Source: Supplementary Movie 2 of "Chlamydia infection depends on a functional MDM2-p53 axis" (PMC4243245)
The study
The authors infect cultured human cells with Chlamydia trachomatis L2 and use blotting, drugs and live imaging to ask what happens to the host stress-response protein p53 and its regulator MDM2, a ubiquitin ligase.

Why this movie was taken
It is the drug-treated member of a set of time-lapses of one reporter line. MCF7 cells express p53-Venus (green, from a constitutive metallothionein promoter) and mCherry-53BP1 (red; 53BP1 is a DNA damage response protein), overlaid on grey brightfield. Cells were infected at MOI 0.5, so infected and uninfected cells can share the field; infected cells are recognised by their bacteria-filled inclusions in brightfield. 5 µM Nutlin3a, which blocks the binding of MDM2 to p53, was added at 24 h post-infection, when filming starts. Spinning-disc confocal with a 63x objective, single panel, one frame every 20 min; the printed clock (hours:minutes) runs from 00:00 to 24:00, counted from the start of filming. No scale is given.

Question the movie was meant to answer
In the presence of Nutlin3a, how does the nuclear p53-Venus signal behave over time in infected and uninfected cells, and what happens to the inclusions and the cells?

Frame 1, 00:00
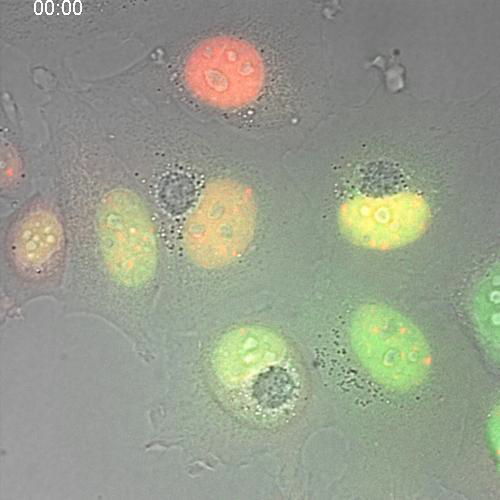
These are MCF7 epithelial cells, some of them carrying *Chlamydia trachomatis*, which replicates inside a membrane-bound vacuole, the inclusion, and draws on host nutrients. MDM2 normally binds p53 and ubiquitinates it, so p53 is continually made and sent to the proteasome; stress loosens this grip, and p53 accumulates and can arrest growth or trigger death. Because a constitutive promoter drives p53-Venus, changes in its nuclear signal should mainly report protein stability. Nutlin3a has just been added to block MDM2's hold on p53, testing whether any p53 loss during infection depends on that interaction.

At 24 h post-infection, three cells hold compact, granular inclusions pressed against their nuclei, two of which are clearly indented, so the bacteria are established but still have most of the cytoplasm to grow into. The small droplets around the inclusions, and in cells without one, are probably lipid. All three infected nuclei still contain p53-Venus, as do most inclusion-free neighbours, but levels vary widely: the uppermost cell shows almost only mCherry-53BP1. Expression differences between cells probably explain this, so each nucleus is best compared with itself. 53BP1 forms foci in several nuclei, with and without inclusions, suggesting some DNA breaks that infection alone does not explain.

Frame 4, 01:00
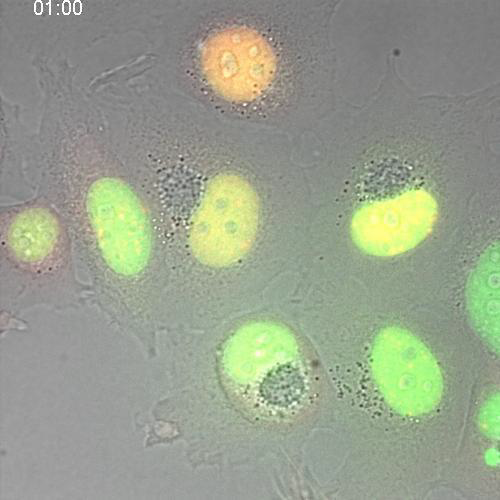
P53 is now building up in the nuclei because Nutlin3a keeps MDM2 from binding it, so newly made p53 escapes ubiquitination and the proteasome. p53-Venus rises in all three infected nuclei and in the inclusion-free ones that stay in view, beginning within the first 20 minutes in several and continuing through the hour. In other cells p53 typically lasts only tens of minutes, so blocking its destruction should show this quickly. Even the uppermost nucleus, which had almost only mCherry-53BP1, gains p53-Venus, so that cell makes the reporter and had probably been degrading most of it. The large nucleus at the field's edge also brightens, by roughly a third, so its p53 was under MDM2 control too.

Infected cells therefore still synthesise p53, and MDM2 was restraining it there too. The inclusions remain similar in size and keep indenting their nuclei. 53BP1 foci look fewer, but rising Venus and focus may hide them, so repair cannot be inferred.

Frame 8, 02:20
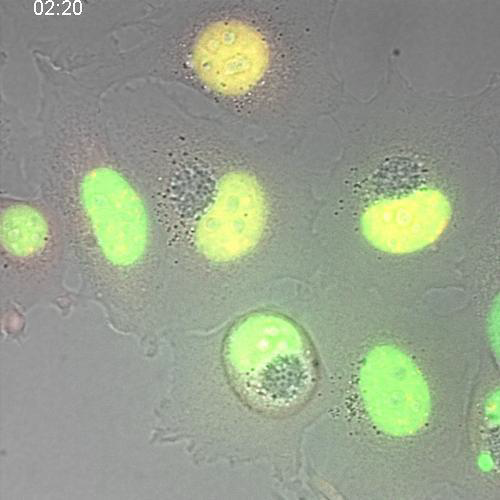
P53 is still accumulating, most clearly in cells that began with little. In the uppermost nucleus, p53-Venus steadily catches up with mCherry-53BP1, and it also rises in the small cell at the opposite edge and in the infected cell with the paler nucleus. Nuclei that were already bright change less. They may be nearing a new balance between synthesis and residual, MDM2-independent degradation, though a saturated display could hide further increases. Infected cells keep their p53 while MDM2 binding is blocked, so the bacteria are not visibly removing it by another route at this stage.

The inclusions persist and perhaps enlarge slightly. One now fits into a deeper hollow in the paler nucleus, probably because the growing vacuole pushes on a deformable nucleus. Granular material beside the nucleus of a cell entering the field is probably a fourth inclusion. The lowest of the three infected cells has a sharper, rounder outline, suggesting partial retraction, but its nucleus remains intact. Neighbouring cells still move their thin margins, so there is no general collapse.

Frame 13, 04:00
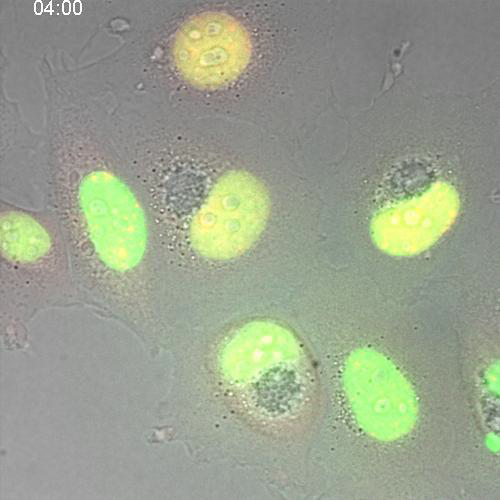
P53 has largely reached a plateau: with MDM2 still blocked, synthesis and the remaining degradation now seem roughly balanced. p53-Venus stays high in all three infected nuclei and their inclusion-free neighbours, with no clear further rise. The uppermost nucleus and the small one at the edge look slightly dimmer, but a focus shift could explain this, and saturation limits what the brightest nuclei can tell us. Infection has therefore still not produced selective p53 loss.

The inclusions persist with little clear growth, and the infected nucleus farthest from the free space curves more tightly around its inclusion, probably bending under the vacuole's pressure. The lowest infected cell is flattening again: its sharp, rounded border softens and its cytoplasm spreads, so the earlier rounding was reversible rather than a commitment to death. In the fourth infected cell, the inclusion lies between two p53-Venus bodies, either lobes of one squeezed nucleus or a nucleus and a separate fragment.

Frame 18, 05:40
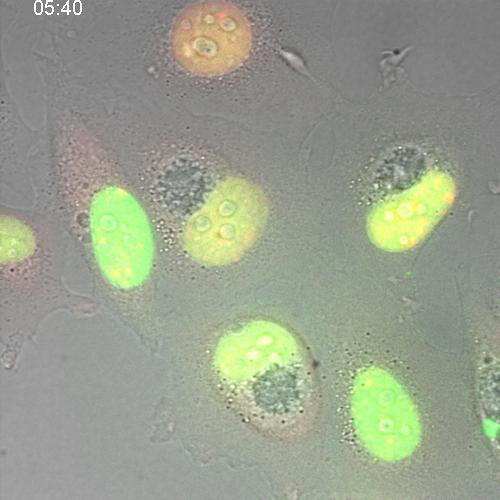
The p53 plateau is beginning to give way, first and fastest in the uppermost, inclusion-free cell. Its p53-Venus roughly halves between 04:00 and 05:40 while mCherry-53BP1 falls only about 15%, so a focus shift, which I suggested earlier, cannot alone explain the dimming. p53 induces MDM2, so in this cell rising MDM2 may be partly outcompeting Nutlin3a; slower reporter synthesis is another possibility. The paler infected nucleus and the small inclusion-free one at the edge also begin to fall, each by roughly a sixth, while the other infected and inclusion-free nuclei hold, so the loss is not tied to a visible inclusion.

The inclusions beside the paler nucleus and in the infected cell farthest from the free space are becoming somewhat larger and coarser, consistent with continuing bacterial growth. Their nuclei remain indented but intact. In the fourth infected cell, one p53-Venus body leaves view; the field edge hides whether it moved or was lost.

The elongated inclusion-free cell shifts its nucleus toward the free space, leaving a tapering cytoplasm behind, so raised p53 has not stopped its movement. No cell divides or dies in view.

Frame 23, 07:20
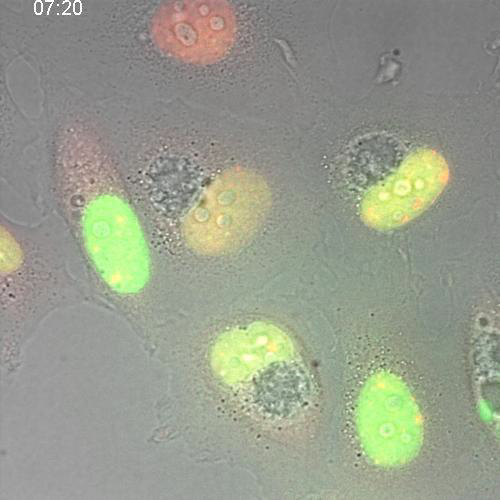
P53 is now declining in more cells, including infected ones, so the plateau is giving way even though Nutlin3a was added to block MDM2. The uppermost, inclusion-free cell has lost most of its p53-Venus while keeping mCherry-53BP1. The paler infected nucleus follows more slowly, and the other two fully visible infected nuclei dim slightly. The two brightest inclusion-free nuclei hold their signal, though saturation could hide a modest fall. Because an inclusion-free cell leads, infection alone cannot explain the loss. MDM2 feedback or weakening Nutlin3a action remains possible; Venus bleaching could contribute, but the unequal pace argues against it alone. 53BP1 foci stand out more in the infected nucleus farthest from the free space, perhaps unmasked by falling Venus rather than newly formed.

The inclusions enlarge, most clearly in that cell and the lowest infected one, consistent with continued bacterial growth. In the fourth infected cell, a clear vacuole-like space opens beside the shrinking visible p53-Venus body, possibly an early sign of stress. The other infected nuclei remain intact.

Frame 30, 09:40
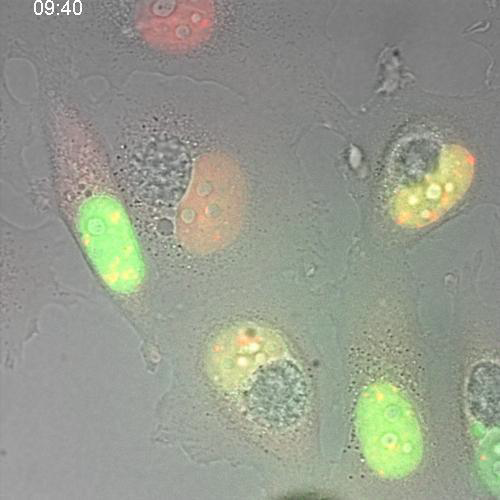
P53 keeps falling where it had begun to fall, so its removal, or a slowdown in its synthesis, now outweighs whatever protection Nutlin3a still gives. The uppermost nucleus shows almost only mCherry-53BP1, and the paler infected nucleus is approaching that state. p53-Venus also fades gradually in the other two long-followed infected nuclei, whereas the two brightest inclusion-free nuclei dim only slightly. That could hint at faster loss during infection, but these two also started with far more reporter. 53BP1 foci stand out more in several nuclei, including the elongated inclusion-free one, so new damage and unmasking by fading Venus both remain possible.

The inclusions beside the paler nucleus and in the lowest infected cell enlarge, so bacterial growth probably continues. The infected cell farthest from the free space retracts its margin abruptly around 08:40, then partly relaxes, its nucleus intact. In the fourth infected cell, a sizeable p53-Venus-positive nucleus comes into view and the clear space disappears, weakening my earlier suggestion of shrinkage and stress.

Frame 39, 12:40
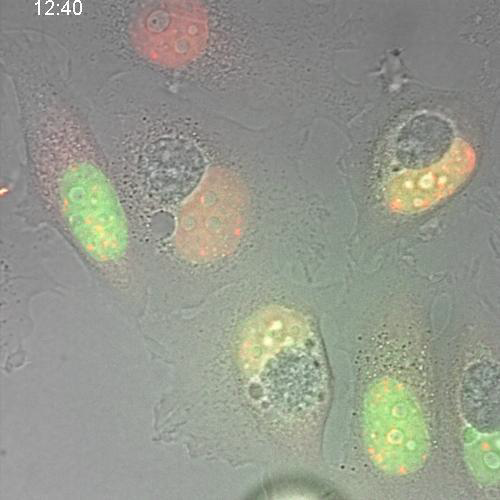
P53 is now falling in the cells that had held it longest, so its decline extends clearly to inclusion-free cells with high reporter levels. The elongated cell loses nuclear p53-Venus steadily from about 10:40, and the other bright inclusion-free nucleus dims more modestly. Their delay may partly reflect larger starting pools, or saturation hiding earlier loss, which weakens my hint of faster loss during infection. The paler infected nucleus is mostly mCherry-53BP1 but has stopped falling, at about a quarter of its peak p53-Venus; the lowest infected nucleus has also levelled off, and the fourth still keeps strong p53-Venus, so infected cells settle at different levels rather than losing p53 entirely. MDM2 feedback, fading drug action, reduced synthesis and bleaching all remain possible. 53BP1 foci stand out more as Venus fades, so new damage remains unproven.

The inclusion farthest from the free space expands into a rounder vacuole, bending its nucleus into a crescent. Beside the paler nucleus, a smooth compartment without visible bacteria swells, probably a host vacuole, and smaller ones form around the lowest infected cell's inclusion. The elongated cell withdraws its leading process and moves its nucleus back, reversing its earlier advance. These nuclei remain intact, with no sign of death.

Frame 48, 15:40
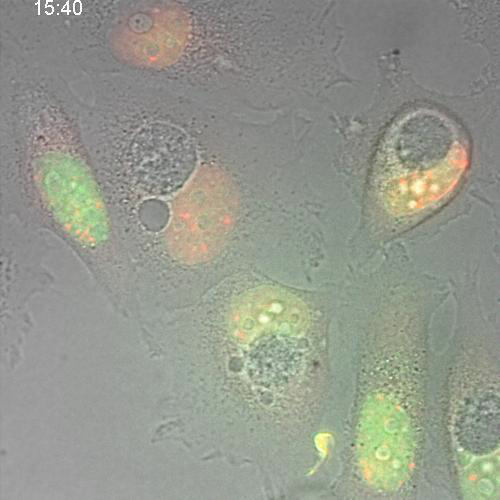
P53 is rising again in the uppermost, inclusion-free cell: its p53-Venus lifts slightly from about 13:20, climbs faster after 15:20, and by 15:40 is back to nearly a quarter of its first peak after hours of near absence. Its earlier loss was therefore reversible, so irreversible bleaching or shutdown of the reporter cannot by itself explain it. A swing in the p53–MDM2 feedback, with MDM2 activity falling once p53 had dropped, is a plausible cause; renewed synthesis is another. In other work, p53 also pulses spontaneously in proliferating cells (PMC3906995). The paler infected nucleus stays low, while p53 fades modestly in the elongated cell, levelling off from about 14:00, and in the fourth infected cell, so the cells are out of step.

In the paler nucleus, 53BP1 gathers into brighter foci from about 14:40 although p53-Venus barely changes. Unmasking explains this poorly, so new damage or a shifted focal plane is likelier. Its inclusion no longer clearly enlarges, but the adjoining smooth vacuole keeps growing. The infected cell farthest from the free space pulls in its margins into a teardrop and stays retracted, probably from weakening adhesion or rising contractility; its nucleus, still squeezed by the inclusion, has not fragmented.

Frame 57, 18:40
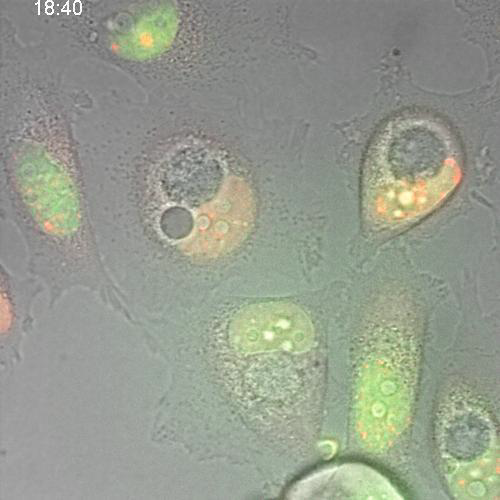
P53 largely recovers in the uppermost, inclusion-free cell: p53-Venus rises until about 18:00, to roughly 70% of its first peak, and now dominates the nucleus, while from about 16:20 much of its 53BP1 gathers into one large body. The cell can therefore rebuild p53 after near absence, which fits swinging MDM2 feedback or renewed synthesis. The paler infected nucleus shows no comparable rebound, and the elongated inclusion-free cell stays near its reduced level; one rebounding cell cannot show that infection prevents recovery.

The paler infected cell begins drawing its granular cytoplasm tightly around the inclusion and nucleus from about 17:20, probably a contraction like its retracted neighbour's. Its inclusion looks narrower, so growth has paused, or the contracting cell has shifted it in focus. In the lowest infected cell, the smooth vacuoles beside the inclusion disappear by 17:40, and the inclusion, still dark at 18:20, turns pale and indistinct by 18:40; rupture or a focal shift could explain this, but its nucleus stays smooth and p53-positive. At the field's edge, a blebbed cell swells into a smooth dome, suggesting injury or death, with its infection status unclear.

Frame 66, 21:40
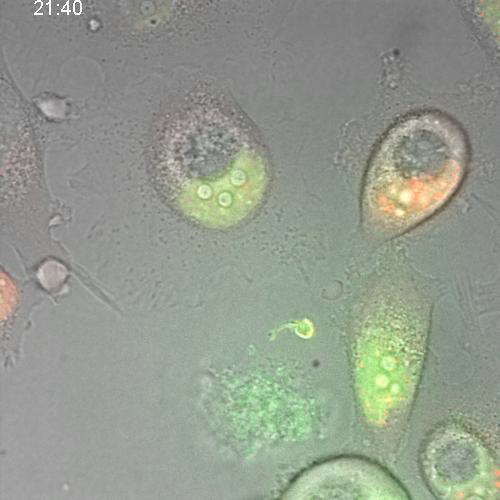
The lowest infected cell dies by lysis, releasing a granular cloud that probably contains its bacteria. By 19:00 it has swollen into a broad balloon, its inclusion boundary is gone and its nuclear p53-Venus has turned patchy as nearby granules take up the signal. The nucleus has dissolved by 20:00 and the outer membrane has gone by 20:40. The paling at 18:40 was therefore probably inclusion rupture. In other studies, *Chlamydia* also exits by rupturing the inclusion before the host cell lyses, but this typically takes about 16 minutes (PMC5353685), against about two hours here. Ordinary exit at 43–45 h post-infection thus fits only partly, and Nutlin3a-induced injury could contribute. The fluorescent debris may be adsorbed Venus or autofluorescence, so it does not report p53 stability.

The paler infected nucleus regains p53, with Venus climbing clearly from about 20:20 to dominate by 21:40. Infection therefore does not prevent the rebound, which again fits swinging MDM2 feedback. Its smooth vacuole vanishes between 20:00 and 20:20, perhaps collapsing or discharging; whether the two are linked is unclear. The teardrop-shaped infected cell stays contracted, its p53 low and nearly steady. In the uppermost cell both markers fade together, suggesting a focus shift, and the elongated inclusion-free cell carries its nucleus out of view.

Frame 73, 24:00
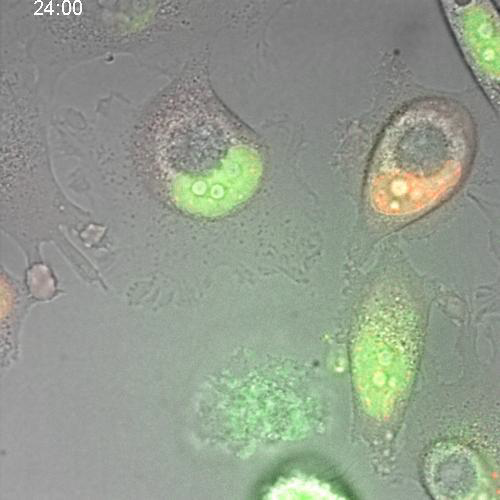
P53 completes its rebound in the paler infected nucleus: p53-Venus climbs until about 23:20 and then levels off at roughly three quarters of its first peak, while the inclusion still indents the nucleus. A cell with a large, late-stage inclusion can therefore still make and keep p53 in the drug. Its teardrop-shaped infected neighbour shows no such rebound: its p53-Venus stays low and steady under stronger mCherry-53BP1, so p53 remains out of step between infected cells. Swinging MDM2 feedback could produce this, but so could differences in reporter synthesis. The bright inclusion-free cell beside the lysed debris, now narrowed into a spindle, keeps its p53. Over 24 hours with Nutlin3a, p53 loss thus never tracked infection consistently, though these few cells cannot exclude a weaker bacterial effect.

The paler infected cell extends a pointed process from its granular side, so its earlier contraction was at least partly reversible. The domed cell at the field's edge roughens from about 22:20 and shrinks into a bright, granular body, probably dying; its brightness may reflect condensation rather than stabilised p53. The lysed cell's debris stays in place, with no sign yet of new inclusions nearby.

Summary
MDM2 normally marks p53 for destruction, so blocking their binding with Nutlin3a lets newly made p53 accumulate. Nuclear p53-Venus rose within the first 20–60 minutes in infected and inclusion-free cells and plateaued in most by about 02:40–04:00. It then fell unevenly: first in the uppermost, inclusion-free cell (halving between 04:00 and 05:40), next in the paler infected nucleus, then in the others. Only the uppermost nucleus nearly emptied; the infected nuclei levelled off well above zero. p53 recovered in the uppermost cell between about 13:20 and 18:00, and in the paler infected nucleus between about 20:20 and 23:20. Returning MDM2 activity could explain these swings, but MDM2 was not measured.

Inclusions enlarged mainly between about 05:40 and 12:40, then changed little. The lowest infected cell's inclusion became indistinct by 18:40; the cell ballooned by 19:00, lost its nucleus by 20:00 and lysed by 20:40, probably releasing bacteria. Another infected cell stayed contracted, while the paler one partly re-extended. No cell visibly divided.

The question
With Nutlin3a, infected and inclusion-free cells both accumulate nuclear p53 (00:00 to 04:00), then lose and sometimes regain it out of step. An inclusion-free cell leads the decline (05:40), and an infected cell rebounds while its contracted infected neighbour stays low (24:00), so p53 loss does not follow infection. Inclusions enlarge (09:40, 12:40) and mostly persist; one infected cell lyses (debris at 24:00).

The movie answers partly. Saturation, focus shifts and cells leaving view limit comparison, and early inclusions could be missed. In the untreated companion movie, two infected nuclei show almost no p53-Venus throughout and a third loses it within about two hours, so the persisting p53 here fits protection by Nutlin3a. But one untreated inclusion-free nucleus is also empty until it divides, another pulses, and display settings may differ, so the few cells cannot prove it. Untreated inclusions also enlarge, and any difference in growth is too small to judge from these cells.

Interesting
First, p53 can collapse and return over many hours despite the drug. This could be slow MDM2 feedback, changing synthesis or weakening drug action. An untreated inclusion-free cell rises and falls three times (peaks near 02:30, 11:00 and 17:00), and spontaneous p53 pulses are known in proliferating cells (PMC3906995), so the drug may dampen or stretch an existing rhythm rather than create one. I am confident of the swing in two cells, but not of its cause. Replenishing Nutlin3a, imaging an MDM2 reporter and blocking synthesis at the trough would separate these.

Second, smooth vacuoles form beside inclusions: one swells beside the paler nucleus (09:40 to 18:40) and vanishes by 20:20 as p53 begins its clear rise, while small ones in the lowest infected cell disappear about an hour before its inclusion pales. A similar vacuole appears in the chloramphenicol movie, so Nutlin3a is not required. They may be swollen endosomes or a stress response; their identity and any link to p53 or lysis are guesses. Endosomal, lysosomal and inclusion-membrane markers would test this.

Third, 53BP1 forms brighter foci in the paler infected nucleus from about 14:40, with p53-Venus nearly unchanged. DNA damage is possible, but focus shifts make me only moderately confident, and bright 53BP1 bodies also form in untreated inclusion-free cells, so neither drug nor infection is required. Full z-stacks and γH2AX staining, with and without infection and drug, could decide.

